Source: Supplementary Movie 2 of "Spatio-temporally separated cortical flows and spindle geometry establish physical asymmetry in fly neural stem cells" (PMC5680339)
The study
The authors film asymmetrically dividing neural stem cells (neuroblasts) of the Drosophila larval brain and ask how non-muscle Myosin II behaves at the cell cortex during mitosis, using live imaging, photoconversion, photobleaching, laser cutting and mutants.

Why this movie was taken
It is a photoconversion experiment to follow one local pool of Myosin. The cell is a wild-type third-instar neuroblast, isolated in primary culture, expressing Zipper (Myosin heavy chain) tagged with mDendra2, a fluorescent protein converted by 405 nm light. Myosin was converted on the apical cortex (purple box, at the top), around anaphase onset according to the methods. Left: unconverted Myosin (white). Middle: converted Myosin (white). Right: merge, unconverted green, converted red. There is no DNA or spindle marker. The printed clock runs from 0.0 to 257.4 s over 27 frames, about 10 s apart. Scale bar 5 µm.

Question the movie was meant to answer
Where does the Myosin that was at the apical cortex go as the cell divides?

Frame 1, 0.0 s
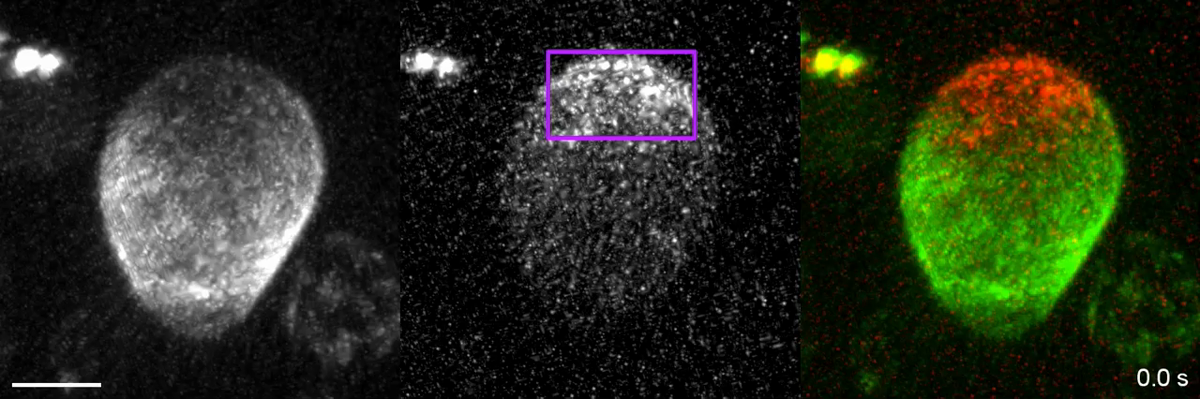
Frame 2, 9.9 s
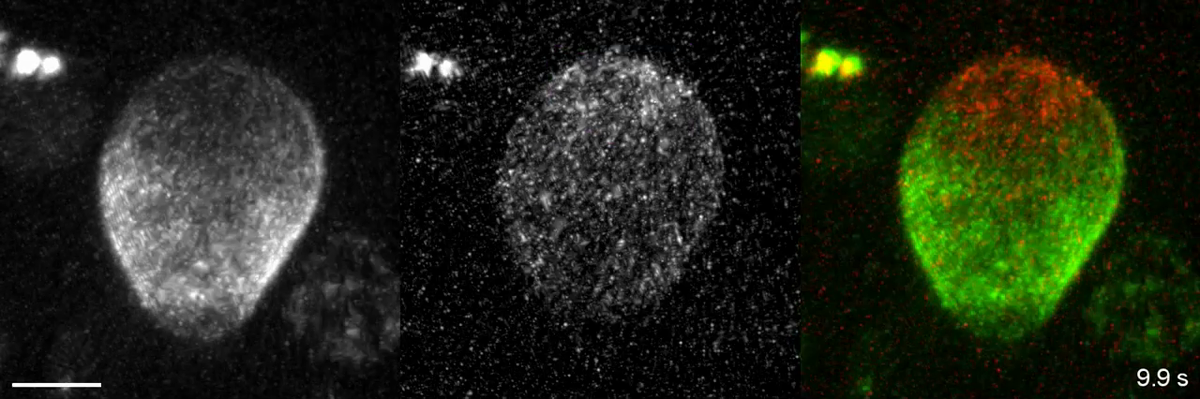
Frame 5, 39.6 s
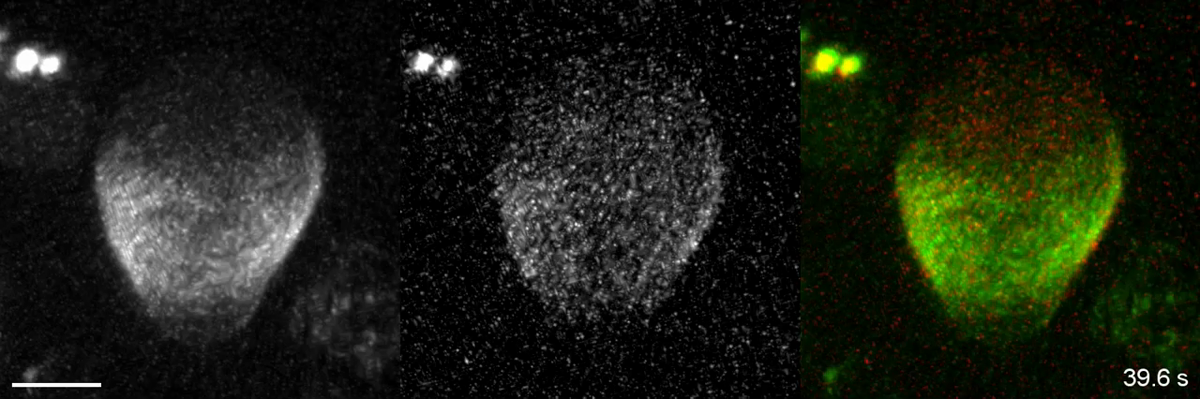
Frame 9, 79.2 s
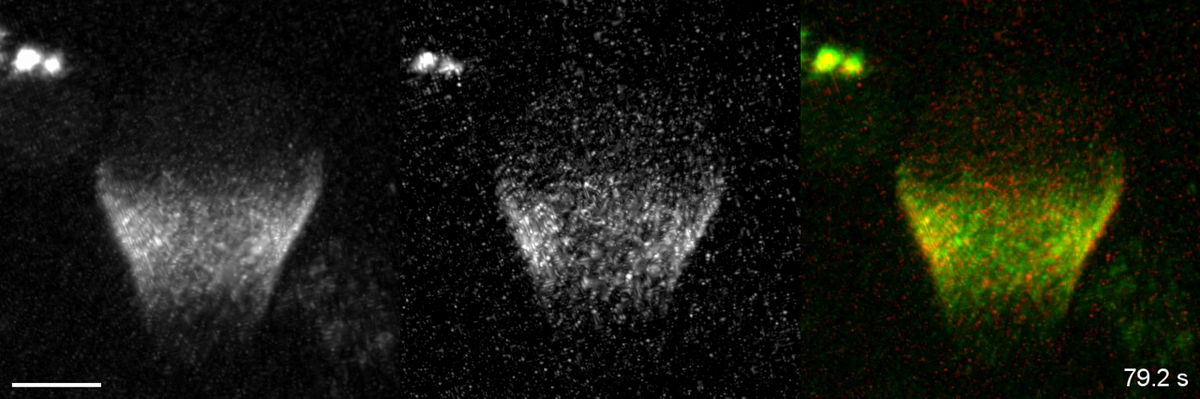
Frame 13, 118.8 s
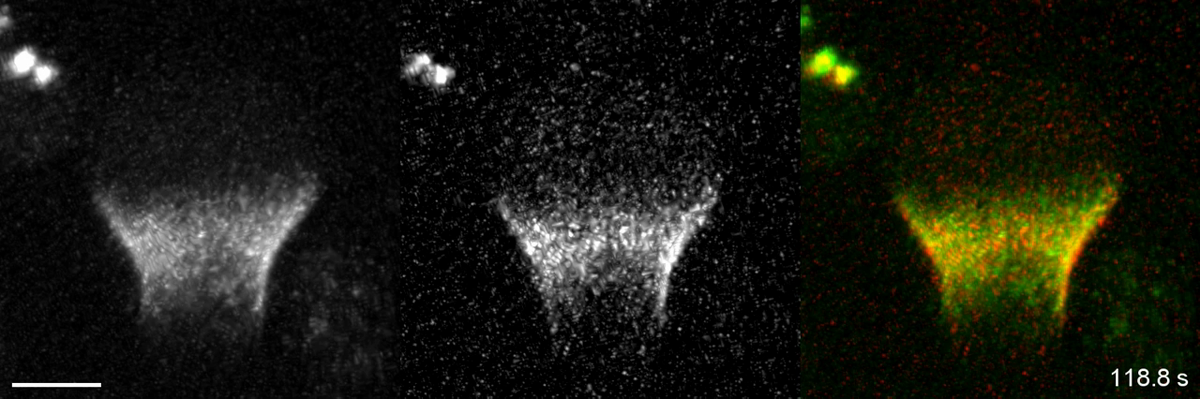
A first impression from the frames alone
The converted cap is brighter on one side, but the opposite flank gains converted Myosin first. Seen: at 0 s the converted cap has its densest off-centre clusters toward the neighbour-facing shoulder, and residual signal lingers on that shoulder at 9.9-19.8 s. From about 30 s, and clearly at 49.5-79.2 s, the strongest flank gain is on the other side. Inference: flow straight down each flank should give the better-loaded side more converted Myosin, at least early on. The crossover suggests that binding sites or local activation on the receiving cortex decide where Myosin gathers, by recapture from the cytoplasm, oblique flow or a faster far-side flow. This weakens the earlier note that uneven flanks favour local delivery.

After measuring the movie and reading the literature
Converted Myosin side bias fades, then barely flips
In one fly stem cell the labelled Myosin cap starts a little brighter on one shoulder and the other flank is briefly a little brighter later, but unlabelled Myosin leans the same weak way, so no special delivery to the far side is shown.

The deciding tests, converting half the cap in many cells and measuring the full stack, cannot be run on this movie. What follows is one cell, and its cause is inferred.

The starting bias is seen. The right shoulder rim holds more converted Myosin for 20 s (70 versus 100, 49 versus 64, 39 versus 52) while unconverted Myosin there is even. The conversion box sits slightly right of centre. By 30 s the bias is gone.

The later left lead is weaker than described. It is present in three of nine frames, 40 to 60 s, and ranges from nothing to +0.13 with rim width. Before that both flanks gain equally; by 69-79 s they are equal within error. 'First' and 'to 79 s' are not supported.

Unconverted Myosin leans the same way (+0.05 to +0.07), and the upper left flank was richer from the start. The ratio between labels is 1.01-1.03 in half-cells and 1.11-1.13 in the rim at two frames, touching 1. Against any crossover, the right side has the label-specific excess at frames 4 and 8 (0.90). The residuals change sign from frame to frame. This looks like fluctuation plus tilt.

The label did lose most of its side. At 20 s it is nearly flat along the cell, and its rim contrast starts low and catches up with unconverted Myosin by 30 s, which suggests spread through the cytoplasm and rebinding. That remains untested: red baseline is unknown, converted Myosin later becomes more rim-enriched than unconverted, and straight flow may run alongside. Texture tracking found no consistent sideways flow, but its peaks are weak.

None of five other movies shows the crossover; only Movie 1 is the same experiment, and it is ambiguous. An off-centre basal pool keeps its side for 30 s, and lateral pools remain strongest on their side early.

The source paper already holds the main points. It reports that apical Myosin spreads over almost the whole cortex, and leaves room for a cytoplasmic contribution. In review, a referee asked for half-cap conversion, and the authors said that early conversion allows exchange and redistribution. Fig. 2d shows a patch on one shoulder labelling the same flank, the opposite of the crossover, and lateral label stayed on its side in 49 of 49 cells.

What is left is a small, unrepeated left/right sequence in one cell. A special receiving flank or oblique flow is not supported, and the movie is too weak to judge flow against recapture.

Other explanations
(a) Far-flank-specific binding or activation: needs a repeatable label and total-Myosin excess there. Total lean is +0.05 to +0.07, within 1-2 SD, and fades. 1 cell, no repeat. About 7%.
(b) Oblique or rotating cortical flow: tested by texture tracking. Unconverted texture in the upper window moves basally by 2-5 px per frame over the first six steps, with sideways steps of -1,+1,+1,-3,-2,+1 px: no consistent direction. In the belt, sideways steps also change sign. Correlation peaks are low (0.11-0.44), and converted texture is not trackable (0.07-0.25); the imposed-shift control was recovered, but it lacked real texture turnover, so it is an easy control. Not excluded; about 5%.
(c) Faster far-side flow: flanks gain equally to 29.7 s. About 5%.
(d) Straight cortical flow that keeps its side, hidden by noise: Fig. 2d shows a patch converted on one shoulder becoming label on the same flank at 29 and 43 s, and the frame 4 and 8 right excess is in its favour. It does not explain the lean at frames 5-7. This may coexist with exchange; about 25% as the main route in this cell.
(e) Tilt or projection: bias grows with rim width (+0.07 at 20 px, +0.13 at 35 px, frame 6). Likely contributes.
(f) Uneven conversion box: likely sets part of the starting bias.
(g) Drift, bleaching, saturation: small or symmetric.

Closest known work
PMC5680339 (source; opened) is nearest: same cell, whole-cortex spread then focusing, early exchange stated in the review file, and one-shoulder conversion in Fig. 2d. Left as new: only an unrepeated, weak left/right sequence in 1 cell.
PMC4958320 (passages opened): cortical flow then direct Myosin recruitment in fly cellularization; same pair of routes, other system.
PMC8641948 (passages opened): neuroblast actomyosin flow turns basal in anaphase; no flank comparison in passages read.
PMC10238489 (passages opened): furrow control in neuroblasts; nothing on sides in passages read.
Not opened, abstract openings only: PMC7546906, PMC12013513 (unilateral furrowing, C. elegans), PMC6803361 (rotational flow, C. elegans).

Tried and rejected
A check used row edges that took in a dim left neighbour and exaggerated the cap bias (-0.68 shoulder); rejected, redone in a check. A fixed rim mask gave a false flip at frame 8; replaced. Contour fitting failed on the cleared cap after frame 3, so early contours were kept. Movie 1 midlines were first wrong, then reset by eye. Movie 1 measures against my reading of 'no crossover': cap halves slightly right (-0.10, -0.07) while the left flank peak is later higher (89/78, 101/84); for it: left arm longer at 0 s (+0.20) and flank totals equal (-0.03, -0.04). Texture tracking was inconclusive. Positive control for the side index: Movie 3's plainly off-centre pool, -0.27 to -0.30. Searches found no matching report.

